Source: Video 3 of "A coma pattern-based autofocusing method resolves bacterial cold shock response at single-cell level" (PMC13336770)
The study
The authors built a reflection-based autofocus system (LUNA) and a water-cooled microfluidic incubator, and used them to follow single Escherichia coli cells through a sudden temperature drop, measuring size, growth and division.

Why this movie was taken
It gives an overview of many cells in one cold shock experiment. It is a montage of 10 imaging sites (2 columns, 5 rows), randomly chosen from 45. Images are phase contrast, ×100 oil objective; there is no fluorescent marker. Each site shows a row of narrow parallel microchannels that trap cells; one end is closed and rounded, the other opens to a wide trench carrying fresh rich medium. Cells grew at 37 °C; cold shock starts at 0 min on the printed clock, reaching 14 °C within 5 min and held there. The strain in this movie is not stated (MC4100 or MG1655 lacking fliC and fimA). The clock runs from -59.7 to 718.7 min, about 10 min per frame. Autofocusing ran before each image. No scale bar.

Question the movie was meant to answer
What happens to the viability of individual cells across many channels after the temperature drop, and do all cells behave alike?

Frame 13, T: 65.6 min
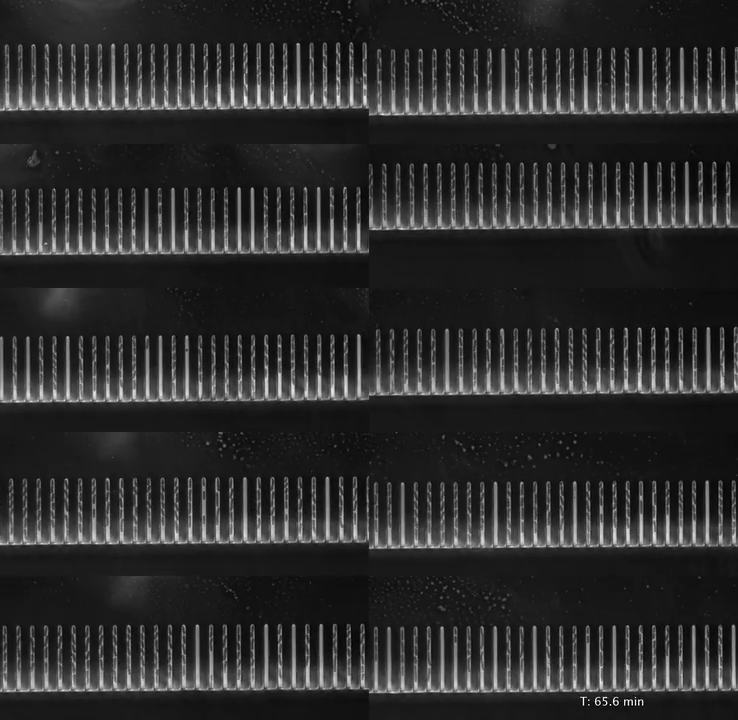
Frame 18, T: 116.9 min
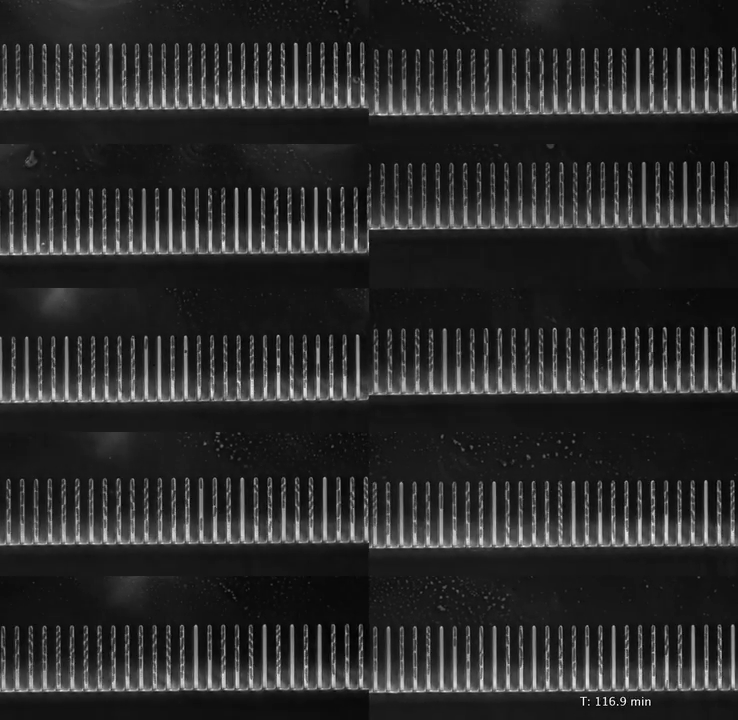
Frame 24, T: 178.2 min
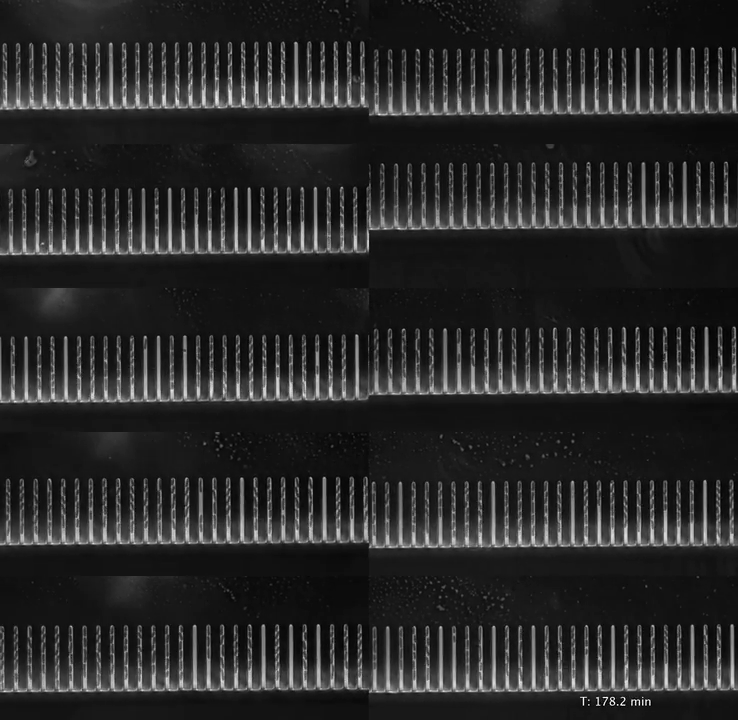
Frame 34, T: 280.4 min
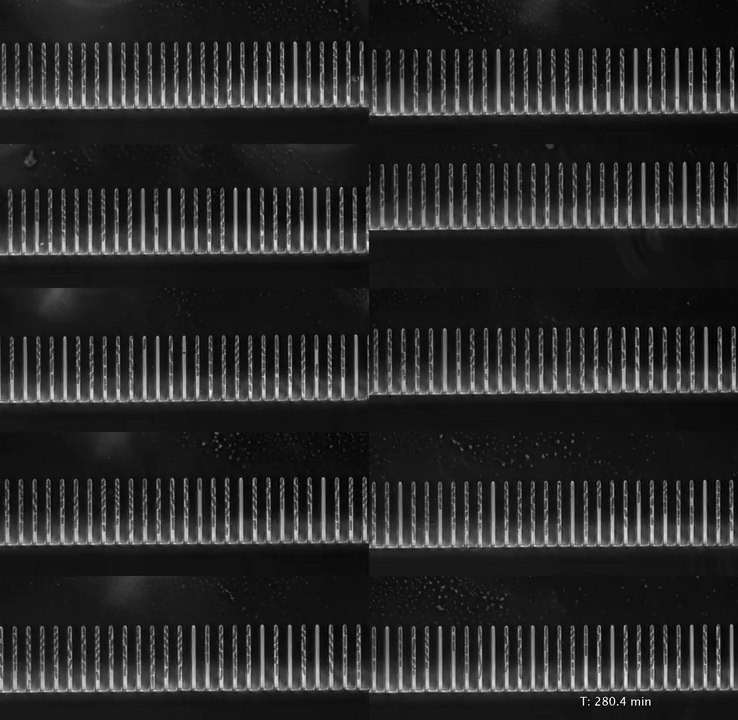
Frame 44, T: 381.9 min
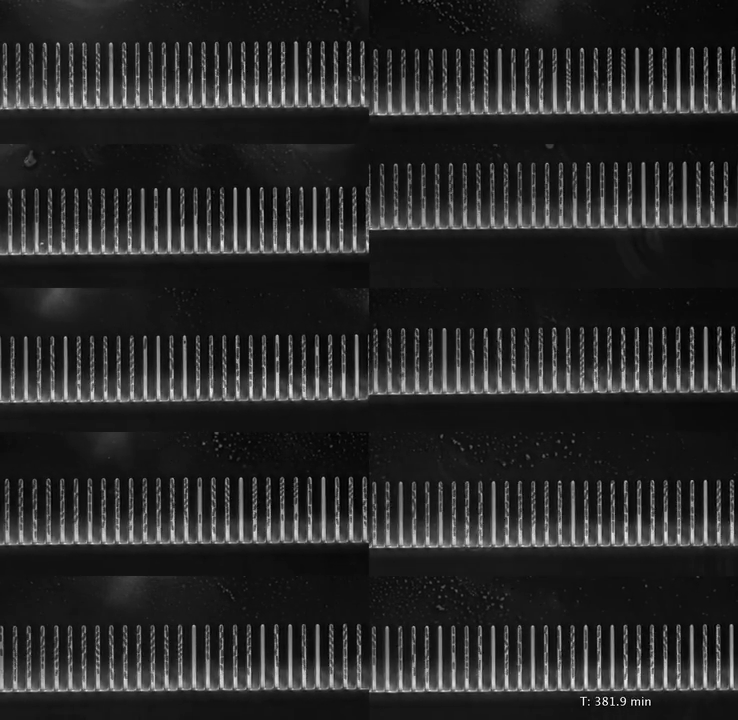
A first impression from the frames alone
Cells become smaller over successive cold generations, so division outpaces elongation. Seen: the followed line divides at about 55, 200-210, 290-300, 423 and 627 min. Newborn length falls to about 70% of the first cold-born daughter, and division length falls by about a third. Visible cell boundaries in crowded channels rise about 10% by 178 min, 20% by 382 min and 30% by 485 min, at every site. Known: temperature alone usually changes E. coli size little in balanced growth, whereas slower growth from poorer nutrients reduces size. Inference: cold may shift the division trigger (FtsZ accumulation, or initiation mass relative to growth), so that several generations of reductive division follow the shock. The supply of fresh medium makes starvation less likely.

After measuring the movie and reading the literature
Bacteria get shorter over generations after chilling
After a sudden chill to 14 °C, E. coli keep dividing but become shorter over about four generations; this movie shows it in one clearly traced cell line and as denser cell boundaries at ten of ten sites, and the paper that published it already plots it for about 750 cells per generation.

A many-lineage length measurement is what the claim needs, and this half-size video could not supply it. My automatic tracker on 228 channels failed its shuffled-frame control: real lineages ended shorter in 102 of 163 cases, shuffled ones in 42 of 59, and pooled tracked lengths did not fall. The evidence from this movie is therefore one clean lineage plus a density measure.

The lineage is a cell left against the closed end of a channel that lost most of its cells around the shock. It divides at about 50, 204, 296, 449 and 653 min. Its length before division is 16.6, 16.0, 12.4, 11.2 and 11.2 pixels, and its newborn length 7.8, 8.5, 6.3, 5.8 and 6.0 pixels (pictures). Division length thus falls by a third, as the reader said. Newborn length falls to 77% of the first cold-born daughter, not 70%, and two of the five division times were 20-30 min early. The first full cold cycle still ends near the old length.

Crowded channels agree at 10 of 10 sites. Spatial frequency along about 238 occupied channels, which needs no threshold, rises by 3-10% at 178 min, 15-23% at 382 min and 17-27% at 485 min. Peak counts rise similarly at a loose threshold, but the rise disappears at the strictest one, with only 7 of 10 sites above baseline. Cells also pack obliquely, and sharpness partly recovered late, so denser boundaries are not pure shortening. Video 2 stops at two hours and shows little change; Video 1 loses focus.

The source paper settles the matter. Figure 4B shows division length falling generation by generation to about -25%; the text gives three to four generations to stabilise; Appendix 1 table 2, with 715-777 cycles per cold generation, gives birth length from 2.62 to 2.08 µm and added length from 2.69 to 1.85 µm. Batch volume falls to about 0.65 by five hours, which answers the reader's refutation test. The other cold-shock supplements I opened do not contradict this.

What is untested is why. The authors report that adder behaviour persists, so the simplest description is an adder whose increment declines. A changed balance between division protein and elongation resembles theory for nutrient downshifts, but that theory predicts a quick drop. Initiation mass and cold-limited uptake are equally open, as there is no FtsZ or replication marker. Nothing in the observation is new; interest is low.

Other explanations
1. Tilting or side-by-side packing with constant volume: contributes to crowded-channel counts (oblique packing seen) and cannot be separated from shortening there; cannot explain the isolated cell, and batch volume falls. As full explanation 0.03.
2. Focus, sharpness or compression: sharpness partly recovers late and may inflate counts; empty channels give almost no false peaks, and it cannot shorten one traced cell by a third. Full explanation 0.02.
3. Nutrient limitation or cold-limited uptake: fresh rich medium flows, and batch cells shrink too, which argues against poor feeding in channels; slowed uptake is not excluded. 0.1 as the cause.
4. Thermal contraction: should be immediate; here and in the paper's G0 (median -1.3%) length is nearly unchanged at first. 0.01.
5. Ageing of the closed-end cell: boundaries rise along the measured part of the channels, not only at the end cell. 0.03.

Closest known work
Nearest: PMC13336770, the source (opened): same experiment, same result, far more cells; it does not test the FtsZ/initiation idea. Left as new: nothing in the observation; only an untested mechanism.
PMC10163005 (opened): theory in which nutrient downshift prioritises division over growth; similar logic, but nutrient rather than temperature, and a rapid drop rather than a gradual one.
PMC13410753 (opened): commentary citing Schaechter 1958 on medium and temperature; passages read give no cold-shift time course.
PMC4057180 (opened): E. coli O157:H7, 35 to 14 °C, growth lag and proteome; no size series in the passages found.
PMC12607864 and PMC6200984 (abstracts only): envelope stress reduces added length; high osmolarity reduces size through initiation volume.

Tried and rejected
Automatic tracking of the closed-end cell in 228 channels: frame-shuffled control gave the same fall, and pooled lengths did not fall, so rejected as evidence either way. First-boundary distance in crowded channels: direction depends on threshold. Cell width: not resolvable at about 4 px per channel. Empty-channel ratio segmentation failed near the cap, replaced by edge gradients. Site 9 channels 6 and 16: several or overlapping cells, not used as clean lineages, although tracked division lengths in channel 6 fell too (11.75, 10.5, 9.5 px at 127, 270, 423 min). Video 1 as control: out of focus after cooling.

